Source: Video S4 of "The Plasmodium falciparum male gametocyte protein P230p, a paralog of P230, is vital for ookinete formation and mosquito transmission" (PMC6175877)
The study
The authors disrupted the p230p gene of P. falciparum (strain NF54) with CRISPR/Cas9 and compared sexual-stage and mosquito-stage development of the mutants (PfΔp230p-1 and PfΔp230p-2) with wild type. P230p is expressed in male gametocytes.

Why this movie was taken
It belongs to a set (Videos S1-S6) of live P. falciparum gametocyte cultures, wild type and PfΔp230p, examined in a Bürker cell chamber by light microscopy. Day-14 cultures with mature (stage V) gametocytes in human red blood cells were activated with fetal calf serum at room temperature and viewed about 10-20 min later (elsewhere the text says 15-30 min). Single bright-field panel, no fluorescent marker shown. The caption does not say which line this file shows; it may be a mutant, but this is unsure. The short dark lines near the bottom are not explained. No clock or scale bar is visible in the frames supplied; the frame interval is not given.

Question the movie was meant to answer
Do activated male gametocytes form moving male gametes here, and how do these and the surrounding red blood cells behave towards each other?

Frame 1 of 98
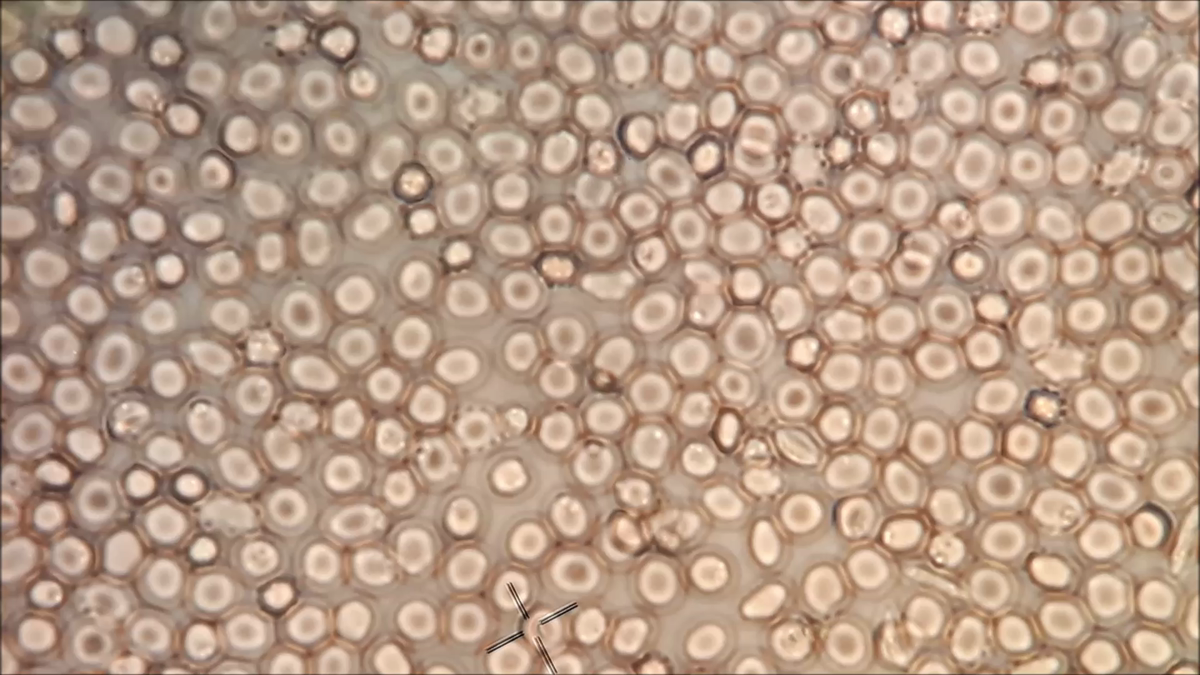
The system is a Plasmodium falciparum gametocyte culture making the switch that normally follows a mosquito's blood meal. Mature male and female gametocytes lie dormant inside human red cells until cooling and serum activate them. From other work, activation raises cGMP and calcium in the male, which then replicates its DNA three times, assembles axonemes in its cytoplasm, leaves its red cell and releases up to eight whip-like gametes (exflagellation). Their beating drags nearby erythrocytes, and wild-type gametes also stick to them, forming clusters called exflagellation centres. The 6-cysteine surface proteins of male gametes help with this adhesion, so the test here is whether motility and red-cell binding occur together or come apart.

At this moment, uninfected erythrocytes dominate, settled as a loose single layer of discs with dimpled centres. Some have crenated into spiky spheres, probably from stress in an old culture. Several rounded, granular cells could be activated parasites with haemozoin, and a few slender bodies, including one at the edge of the close-up, could be gametocytes that have not rounded up, but without a marker neither is certain. No obvious rosette of red cells has formed around a parasite; a single still cannot show whether any flagella are beating.

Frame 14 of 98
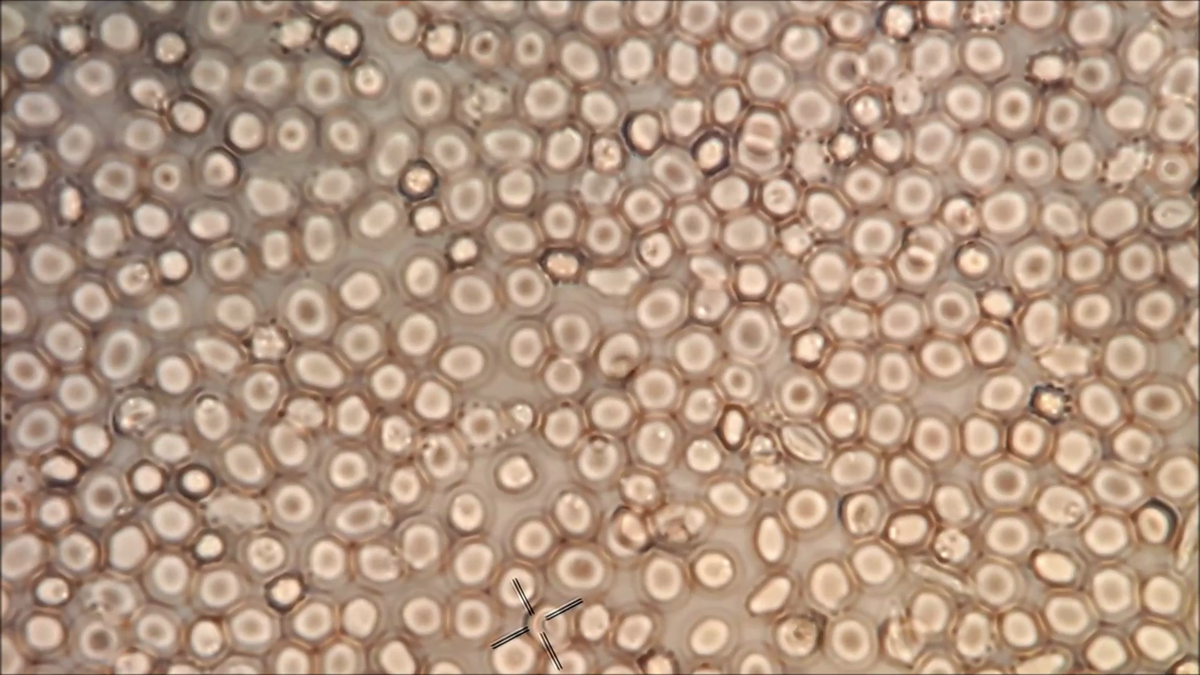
Two small bodies are already restless while the red-cell layer around them is still, so something in the culture may be generating its own movement. Near the centre of the layer, a dark, ring-like body about half a red cell wide leaves the gap between erythrocytes, rides onto the edge of one oval cell within the first several frames, and keeps turning there. A second granular body, near an edge of the field, works from the gap beside an erythrocyte with a central speck onto that cell's rim. Each could be a male gametocyte or its pigmented remnant with gametes beating on it, which would turn and push the body; no flagellum is resolved, so loose debris is still possible.

The rest of the layer shifts together with the dark guide lines, so that drift is in the imaging and carries no fluid flow. Neither restless body pulls its neighbouring red cells, and the other rounded, granular cells stay in place. They could be females, males that have not exflagellated, or altered red cells.

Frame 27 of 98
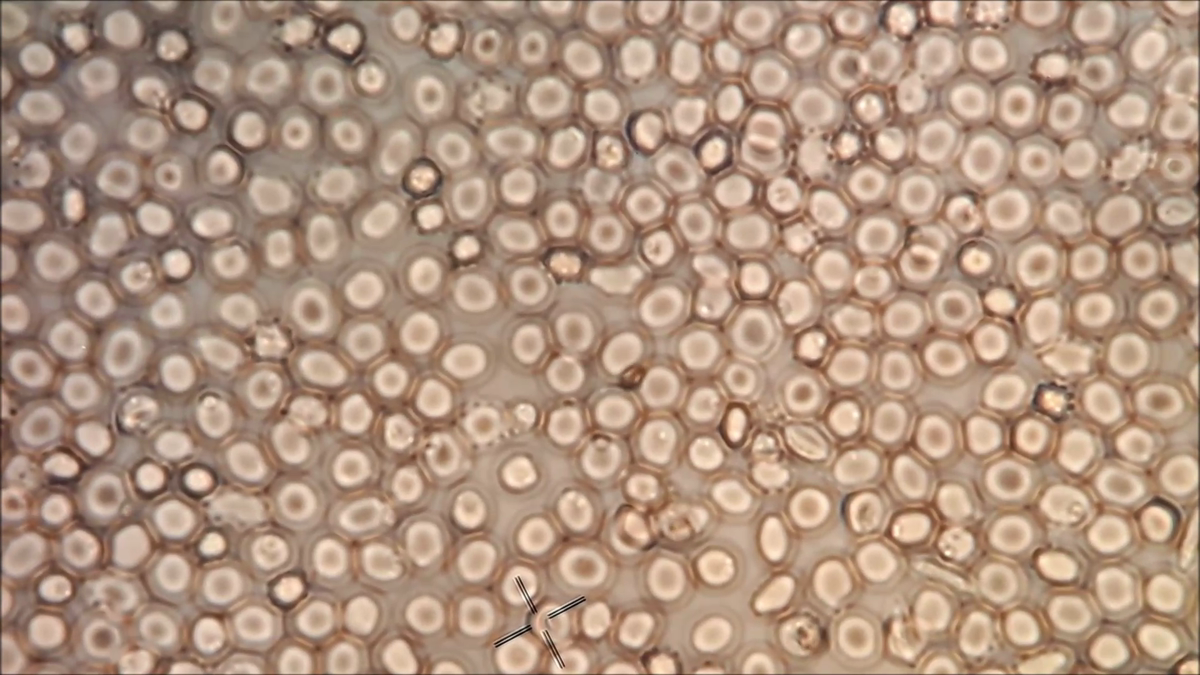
Both restless bodies stay active and still gather no red cells. The one near the centre of the layer slides off the oval erythrocyte early on, turns into a compact dark ring in the gap, and in the last two frames slips sideways along it toward the next cell by more than a third of a red-cell diameter. The uncovered erythrocyte is an intact disc, so the body was lying over or under it and was not growing inside. The second body moves from the rim of the speckled erythrocyte onto its face, where its dark granules, probably haemozoin, keep rearranging.

Turning combined with irregular pushing is what beating gametes attached to a pigmented body would produce, although no flagellum or beat is resolved. Within the tight group of overlapping cells just below centre, a smaller dark structure also changes shape in place. The erythrocytes touched by the two bodies are neither dragged nor held, so contact is weak or brief.

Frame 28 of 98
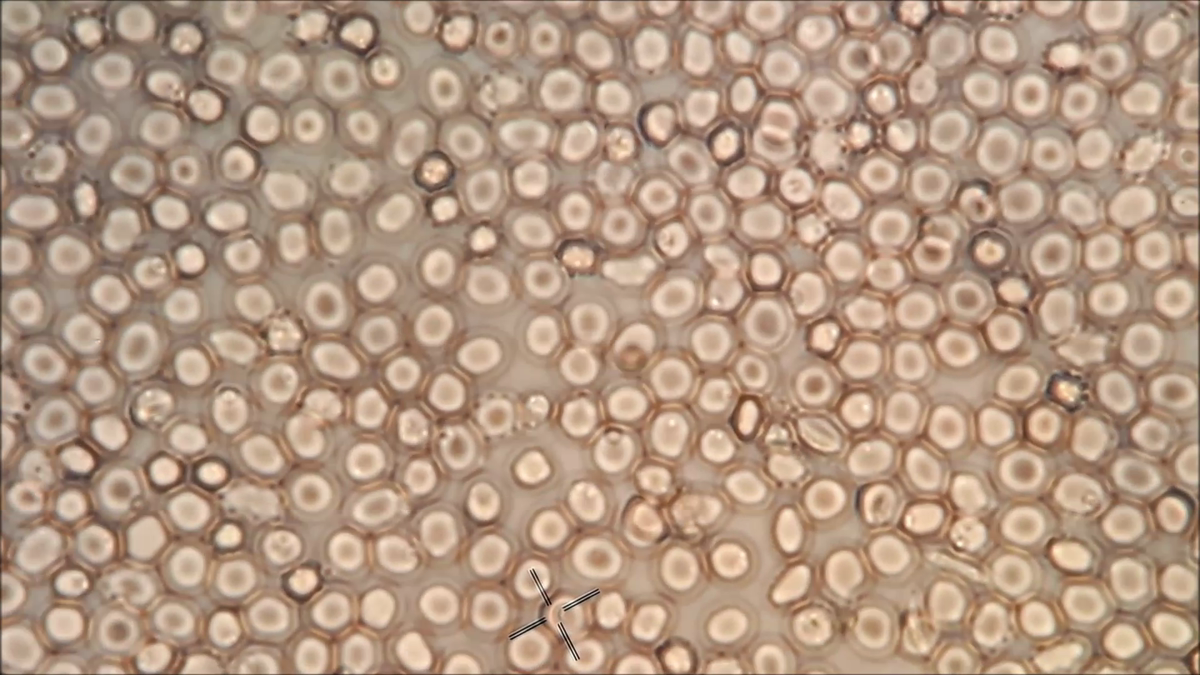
The recording resumes here after a cut, so the sudden changes since the last frame do not measure how fast anything moves. The whole field, its focus and its lighting jump together, and an unknown time may have passed.

What can be compared is where things lie. The restless body near the centre of the layer is now over the face of the oval erythrocyte it had uncovered, and the second one has left the face of the speckled cell for the gap beside it. Both therefore kept exchanging places between gaps and cell surfaces, without staying bound to a particular red cell. Almost all the erythrocytes, by contrast, have kept the same neighbours and outlines across the break. No cluster of red cells has built up around either body, so if these are exflagellating males they had not begun collecting erythrocytes.

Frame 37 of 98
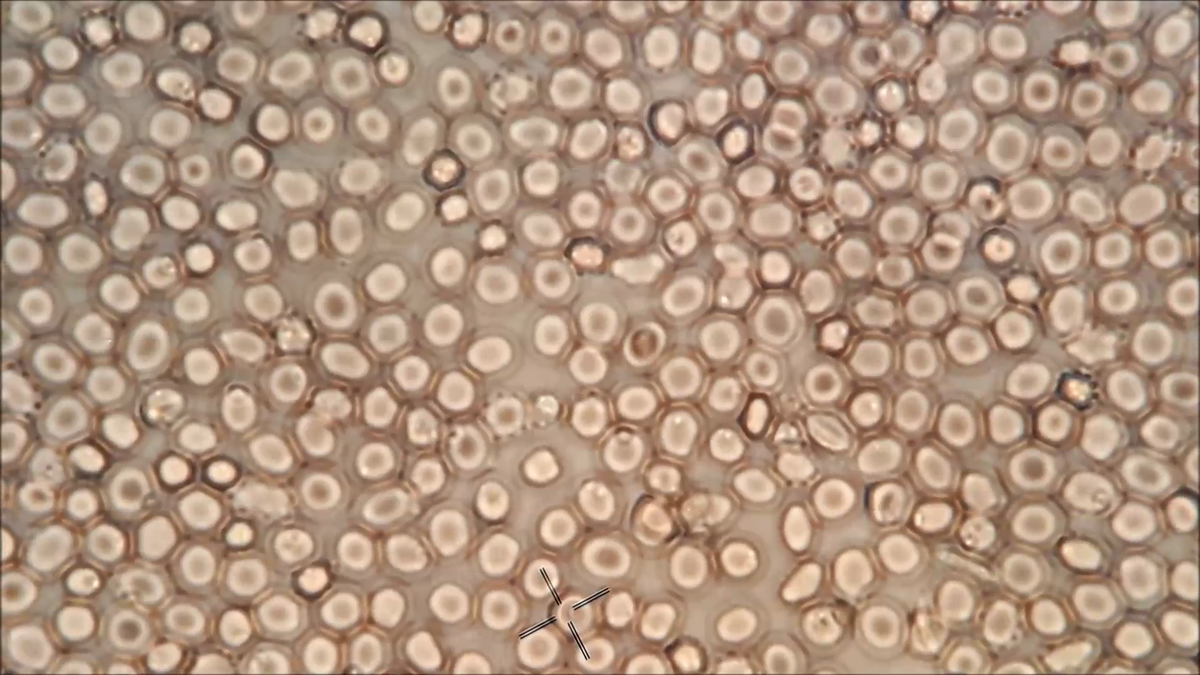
Both restless bodies continue to roam over red cells without moving them. The one near the centre of the layer works from near the rim of the oval erythrocyte to the middle of its face, slips partly back, and ends close to the centre. The second comes out of the gap beside the speckled cell and settles against that cell's rim. Their frame-to-frame shifts are many times larger than those of the surrounding discs, which mostly hold their places once the shared image shift is allowed for.

This contrast favours bodies driven from within, probably male gametocytes or pigmented remnants with beating gametes, over simple thermal jitter. It is not proof: settled, tightly packed red cells are restrained, and no flagellum is resolved.

The oval erythrocyte keeps its disc outline while the body crosses it and is not towed or rocked. The granular cells and the spiky crenated cell keep their neighbours, so no exflagellation centre is forming here.

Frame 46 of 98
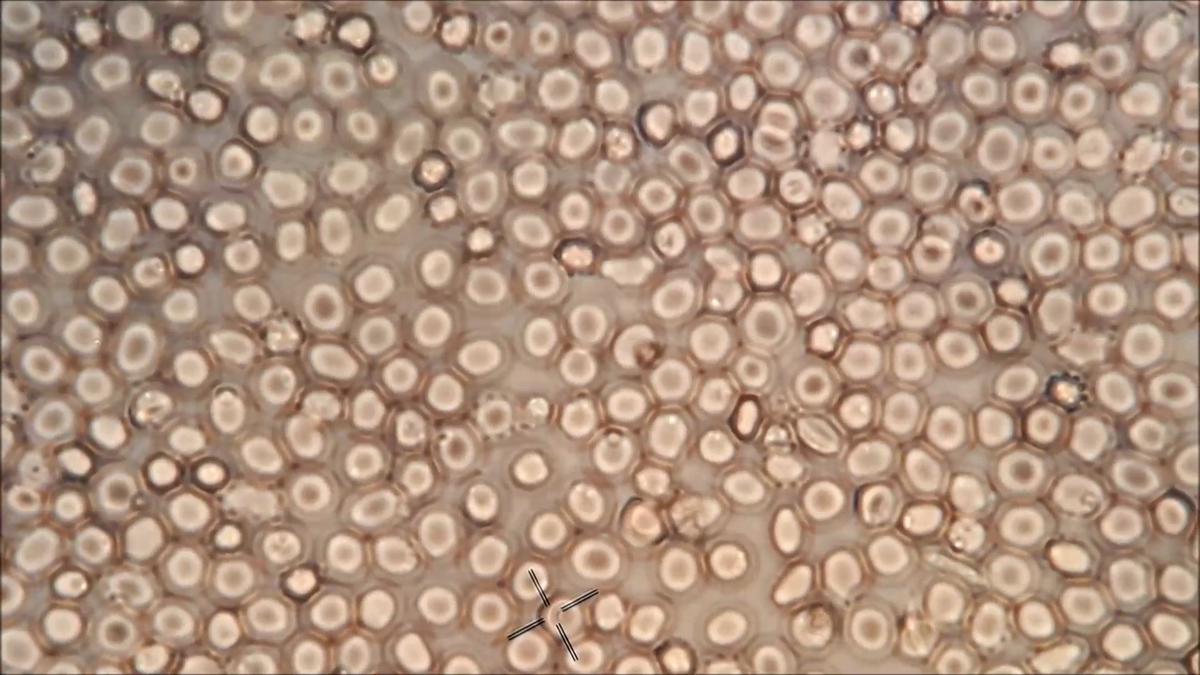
The two restless bodies keep changing position over their red cells, and still neither recruits any. The one near the centre of the layer drops from the middle of the oval erythrocyte toward its lower edge, then swings to the rim facing the next cell in the last two frames, covering roughly a third of a red-cell diameter. As it moves aside, the pale face of the disc reappears, again suggesting that it lies against the red cell rather than inside it. The second body slides from the rim of the speckled erythrocyte over its face.

Such quick displacements between slower spells fit intermittent pushing by attached gametes, though a loose remnant pulled by something unseen would look alike and no flagellum is resolved. The erythrocytes beneath are not visibly towed or folded, so little force reaches them.

Elsewhere, the spiky crenated cell and the rounded granular cells keep their neighbours, and there is still no visible exflagellation centre.

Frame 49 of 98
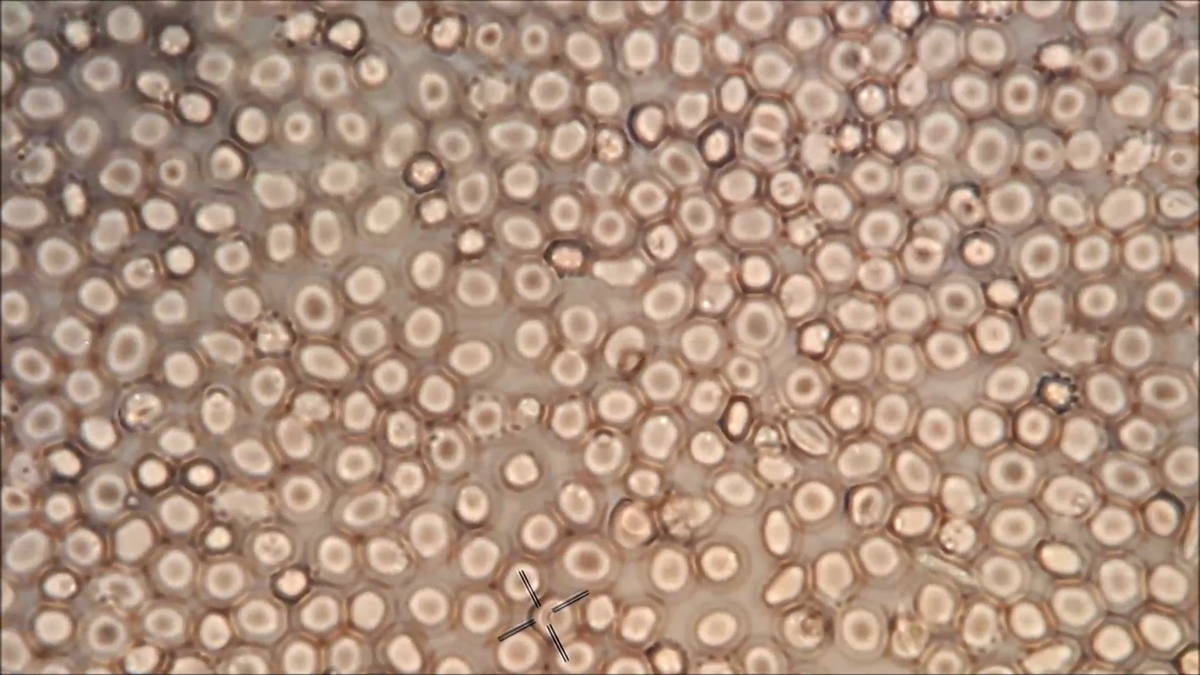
The red-cell layer stays passive over these few frames while the restless bodies do not. The body near the centre of the layer slides back along the rim of the oval erythrocyte by about a quarter of a red-cell diameter and opens from a dark, folded outline into a paler ring, as if it is turning or changing depth. The second body remains over the face of the speckled erythrocyte, with its granules still shifting.

Both remain candidates for exflagellating males or their remnants with gametes attached; no flagellum is resolved in either. Neither red cell underneath is pulled along, and no others are drawn in. The discs, the spiky crenated cells and the other granular cells keep their neighbours and take only the step that the guide lines also make. So movement and red-cell gathering appear to be separate in this field so far.

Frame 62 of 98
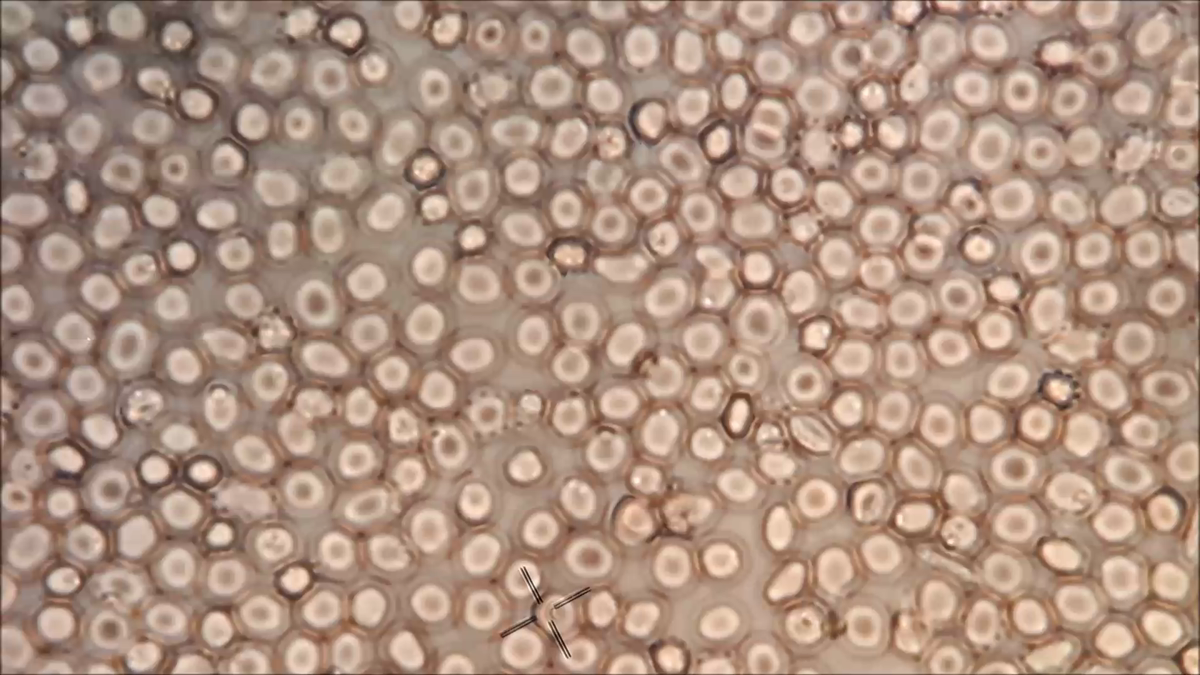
The body near the centre of the layer works free of the oval erythrocyte and shuttles between the two cells that border the gap. It flicks up along the rim, drops into the gap, comes back against the oval cell, and by the end overlaps the edge of the cell on the far side. Single steps reach about a fifth of a red-cell diameter. The second body goes the other way, off the face of the speckled erythrocyte into the gap beside it.

A body that leaves and regains the same red cell is touching it reversibly. That would suit a male whose gametes beat but do not grip erythrocytes, or a remnant they drag about; no flagellum is resolved to show which.

The adjoining erythrocytes are not towed or drawn together beyond the shared image shift. In the close-up, the spiky cell and the rounded dark-rimmed cells keep their neighbours, so no exflagellation centre is forming there.

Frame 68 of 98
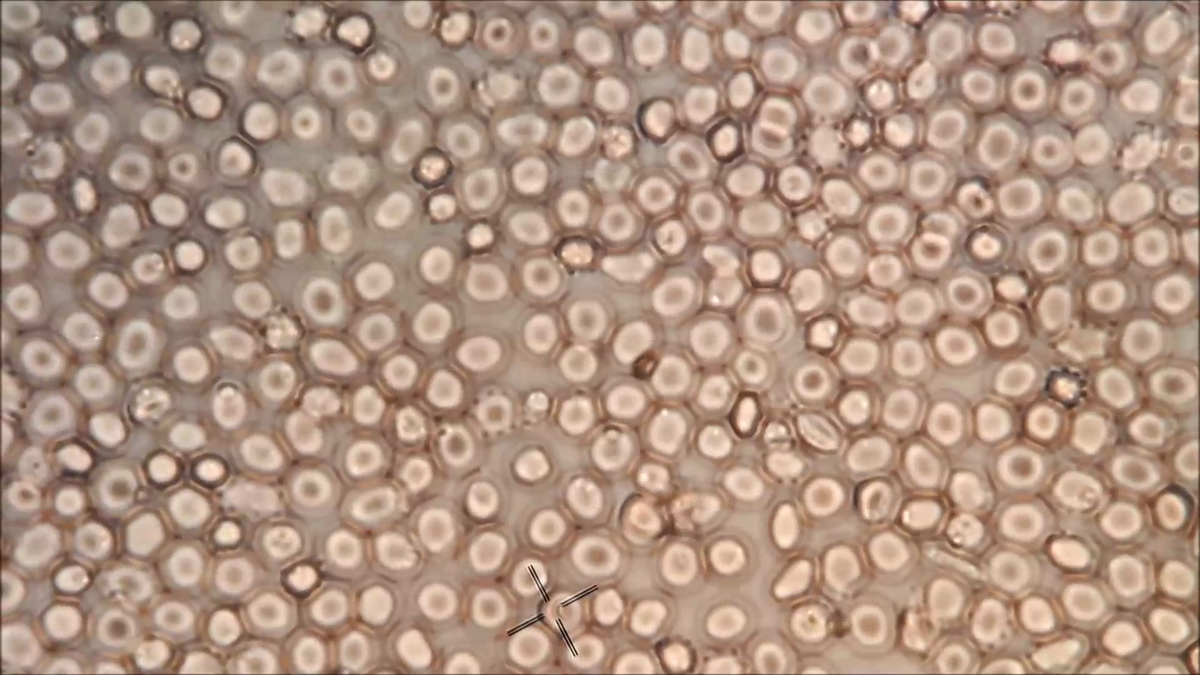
The body near the centre of the layer backs away from the far erythrocyte and settles in the gap, nearly touching both cells. It moves only about a third of its own width, but turns as it goes, from a bent, dark smudge over the far cell's rim to a compact, elongated ring. The second body stays in the gap beside the speckled erythrocyte and continues to change shape.

The turning shows that the body is free to rotate and is not cemented to either red cell. Beating gametes attached to it would explain both the turning and the to-and-fro movement; tumbling alone could explain this short stretch, and no flagellum is resolved.

Neither bordering erythrocyte is dragged or visibly indented. In the close-up, the spiky crenated cell, the granular cells and the surrounding discs keep their neighbours and move only with the guide lines. No exflagellation centre is forming.

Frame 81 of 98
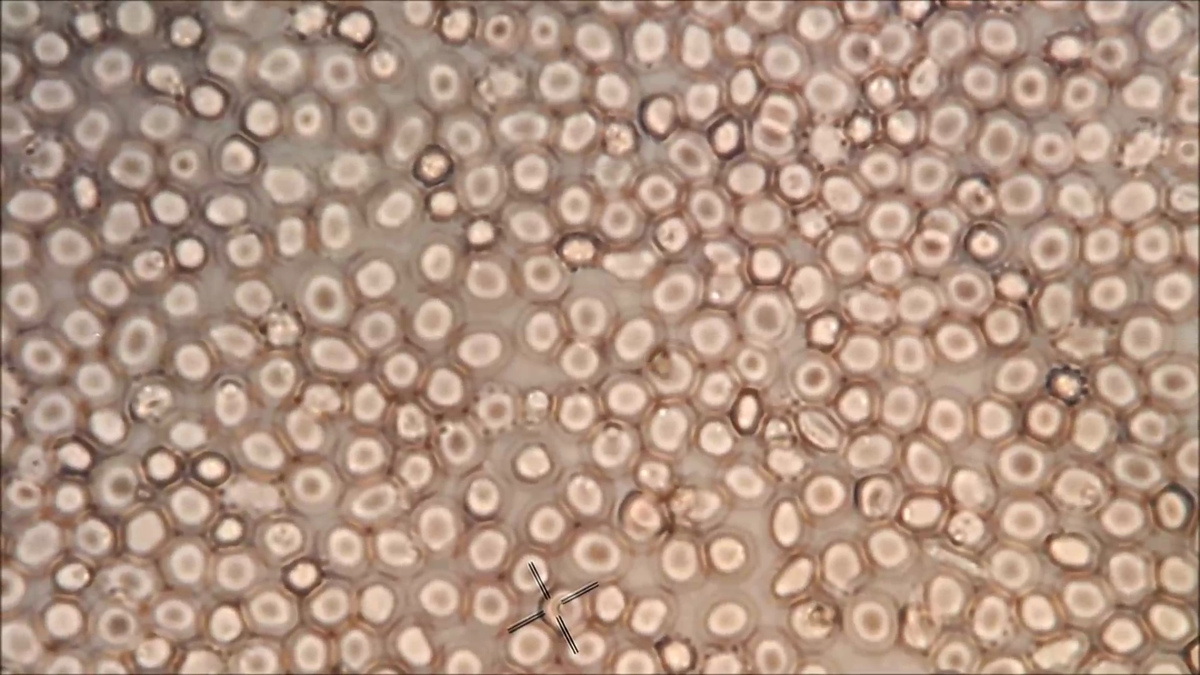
Both restless bodies move back onto red cells, again without taking hold of them. The one near the centre of the layer leaves the gap within the first few frames, rides over the near edge of the erythrocyte on the far side, and then hovers there, alternating between a dark arc and a paler ring as it turns. It has now visited cells on both sides of the gap. The second body returns from its gap to cover part of the speckled erythrocyte, swings out to that cell's rim, and comes back over it.

Two separate bodies showing the same turning and wandering make a chance piece of debris less likely, and exflagellating males or their remnants more likely. No flagellum is resolved in either.

The erythrocytes they touch are neither towed nor visibly deformed. In the close-up, the discs, the spiky crenated cell and the granular cells keep their neighbours, moving only with the image shift, and no exflagellation centre is visible.

